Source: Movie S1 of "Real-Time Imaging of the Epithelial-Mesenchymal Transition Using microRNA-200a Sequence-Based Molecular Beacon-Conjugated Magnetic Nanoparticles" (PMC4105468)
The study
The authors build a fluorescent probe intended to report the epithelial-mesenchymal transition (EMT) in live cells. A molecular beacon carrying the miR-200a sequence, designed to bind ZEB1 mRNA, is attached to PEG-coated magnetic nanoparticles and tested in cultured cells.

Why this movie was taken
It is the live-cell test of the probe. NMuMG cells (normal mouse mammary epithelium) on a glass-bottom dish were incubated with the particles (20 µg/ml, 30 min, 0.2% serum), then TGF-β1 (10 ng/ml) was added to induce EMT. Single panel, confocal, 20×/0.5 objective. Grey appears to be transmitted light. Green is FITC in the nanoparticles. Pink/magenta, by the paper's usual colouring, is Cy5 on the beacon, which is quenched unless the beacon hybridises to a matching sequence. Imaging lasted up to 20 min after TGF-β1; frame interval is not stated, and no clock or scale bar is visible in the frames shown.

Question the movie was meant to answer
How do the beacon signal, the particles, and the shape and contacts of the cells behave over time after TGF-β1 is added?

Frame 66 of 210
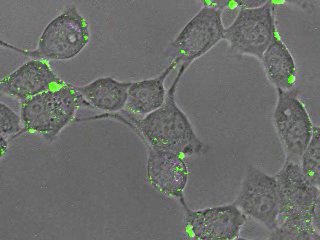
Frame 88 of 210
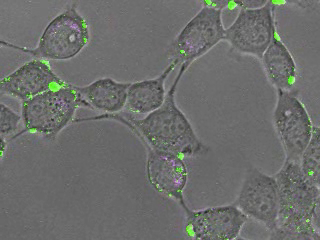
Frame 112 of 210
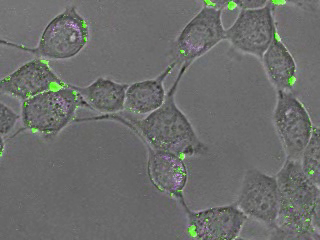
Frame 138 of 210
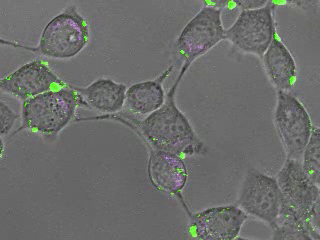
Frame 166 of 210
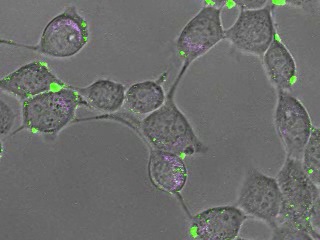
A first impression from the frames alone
Each Cy5 pocket forms on the side of the nucleus facing that cell's surface FITC deposits. Seen: the isolated cell's Cy5 crescent lies toward the edge carrying its row of FITC spots. The rounded and triangular cells fill on the sides nearest the clump at their junction. The heavily loaded cell fills toward the large border clump, and the upper chain cell fills at the end with its FITC spot. The notes treat the clumps as passive and do not mention this. Inference: surface deposits may feed probe locally into nearby endosomes, so signal position would reflect delivery rather than target mRNA. Alternatively, particles and organelles may both sit on the cytoplasm-rich side of an off-centre nucleus. The upper neighbour of the heavily loaded cell also bears clumps but stays dark, so a clump is not sufficient.

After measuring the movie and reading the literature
Probe signal and particle clumps share cell sides
In six of eight lit cells in one movie, the gene-probe signal lies on the side of the nucleus that carries particle clumps on the cell surface, but that is also the roomier side of the cell, so the movie cannot tell whether the clumps fed the signal.

The test that would decide the cause came out undecided, so I state that first: this movie cannot separate "Cy5 lies toward the clumps" from "Cy5 lies on the cytoplasm-rich side". After redrawing outlines and nuclei on grey frames before most Cy5 appeared, Cy5 was nearer the cytoplasm direction in 3 of 5 named cells and nearer the deposits in 2; small errors in placing the nucleus make it a tie. No organelle marker, live scrambled beacon or washed dish is available.

What is seen is an alignment. In the five cells the reader named, the angle between Cy5 pocket and surface FITC averages 19-21 degrees, where random directions give 90 and swapping deposits among cells gives 78 (p 0.025). A sixth cell at the frame edge agrees. Two faint cells do not, missing by 76 and 147 degrees, one with a clear pocket on the side opposite its FITC. So it holds in 6 of 8 lit cells, including all four bright ones, and "each" is too strong. The named cells were picked because they match, and nuclei were placed by someone who had seen the Cy5.

The cause is untested. Feeding from the clumps has some support: the upper chain cell's signal begins near its spot and spreads, the rounded cell loses surface FITC as it brightens, and Cy5 loosely follows surface FITC across 13 cells (p 0.06). Against it, the isolated cell's crescent brightens in place, surface FITC is roughly steady in three bright cells, Cy5 is specially close to deposits in only 3 of 6 cells, and two cells with large deposits stay dark. Saturated clumps hide small losses.

I lean modestly (55%) to shared geometry: probe taken up before imaging brightens in organelles on the roomy side, where particles also sit. The heavily loaded cell supports this best; its pocket covers a patch that already held internal FITC and vacuoles, nearer the cytoplasm axis than its deposits. The upper chain cell goes the other way.

The paper shows these pockets and clumps and endosomal uptake without relating their positions. Its scrambled beacon stays dark, so position could follow delivery while lighting still needs sequence. That uptake can set the signal of a related probe is known, as is convergence of cargo beside the nucleus. What is left is a small, unexplained alignment in one compressed movie: a modest lead.

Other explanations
1. Local feeding from surface deposits, about 20%. For: alignment beats cell-swap; upper chain cell's Cy5 starts nearer its spot and spreads (5.6-8.0 px early, 11 late); three of six cells have Cy5 pixels nearer deposits than other cytoplasm (AUC 0.72-0.75); Figure 5C upper cell fills toward its clump (apparently the movie's edge cell, not independent); Cy5 versus surface FITC across 13 cells Spearman 0.54, p 0.06. Against: the other three AUCs are 0.52-0.56; surface FITC roughly steady as Cy5 rises in the isolated, upper chain and heavily loaded cells (saturation hides small losses), though it falls in the rounded cell (5452 to 2097), which fits feeding or general loss; 2 cells with large deposits stay dark. Needed tests not available: entry tracking, particle washing, scrambled beacon live.
2. Particles already inside, about 15%, overlapping the best explanation. For: internal FITC matches Cy5 within 12-15 degrees in the heavily loaded and rounded cells and falls as Cy5 rises (1474 to 125; 3477 to 812). Against: upper chain cell has no measurable internal FITC, isolated cell almost none; triangular cell misses by 44 degrees; right-edge clump cell loses 2148 to 146 with no Cy5; 13-cell correlation 0.18, p 0.56.
3. Chance or selection, about 5%. The five cells were chosen because they match; two faint unchosen cells miss.
4. Chroma artefact, about 5%: affects weak values, not the main pockets, also seen in Figure 5A.
Target mRNA position: not imaged, not excluded.

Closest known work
Nearest: PMC5600982 (opened in passages): SmartFlare Cy5 probe signal corresponds to uptake/accumulation, not transcript. Same: delivery sets signal. Different: gold probe, whole-cell measurement, no cell side. Left as new: only the within-cell alignment with surface clumps, in 6 of 8 cells.
PMC4105468 (source, opened): same cells; endosomal uptake reported, no such alignment analysed.
PMC9982592 (passages): vesicles enter from different directions and converge unidirectionally near the nucleus, then release cargo; supports organelle geometry.
PMC12203632 (passages): nucleic-acid particles held in late endosomes and degraded; no deposit geometry.
PMC3502855 (passages): beacon false positives from nucleases and protein binding.
PMC6172245 (passages): beacon and carrier share a distribution.
PMC10510712 (passages): single particles desorb or enter within seconds; no clumps.

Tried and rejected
First Cy5 measure counted departing green as magenta and was replaced; its small offsets for the two faint cells had R<0.3 and did not survive. Cytoplasm-over-deposit superiority (10 vs 21 degrees) was claimed in my first draft and is withdrawn: redrawing gives 11.5 vs 19 and jitter a tie. Pixel closeness to deposits holds in 3 of 6 cells only. "Nearer nucleus" AUCs not used (confounded by the mask). Correlations over 13 cells: surface FITC 0.54, p 0.06; internal 0.18, p 0.56. Searches for this geometry found no direct match.

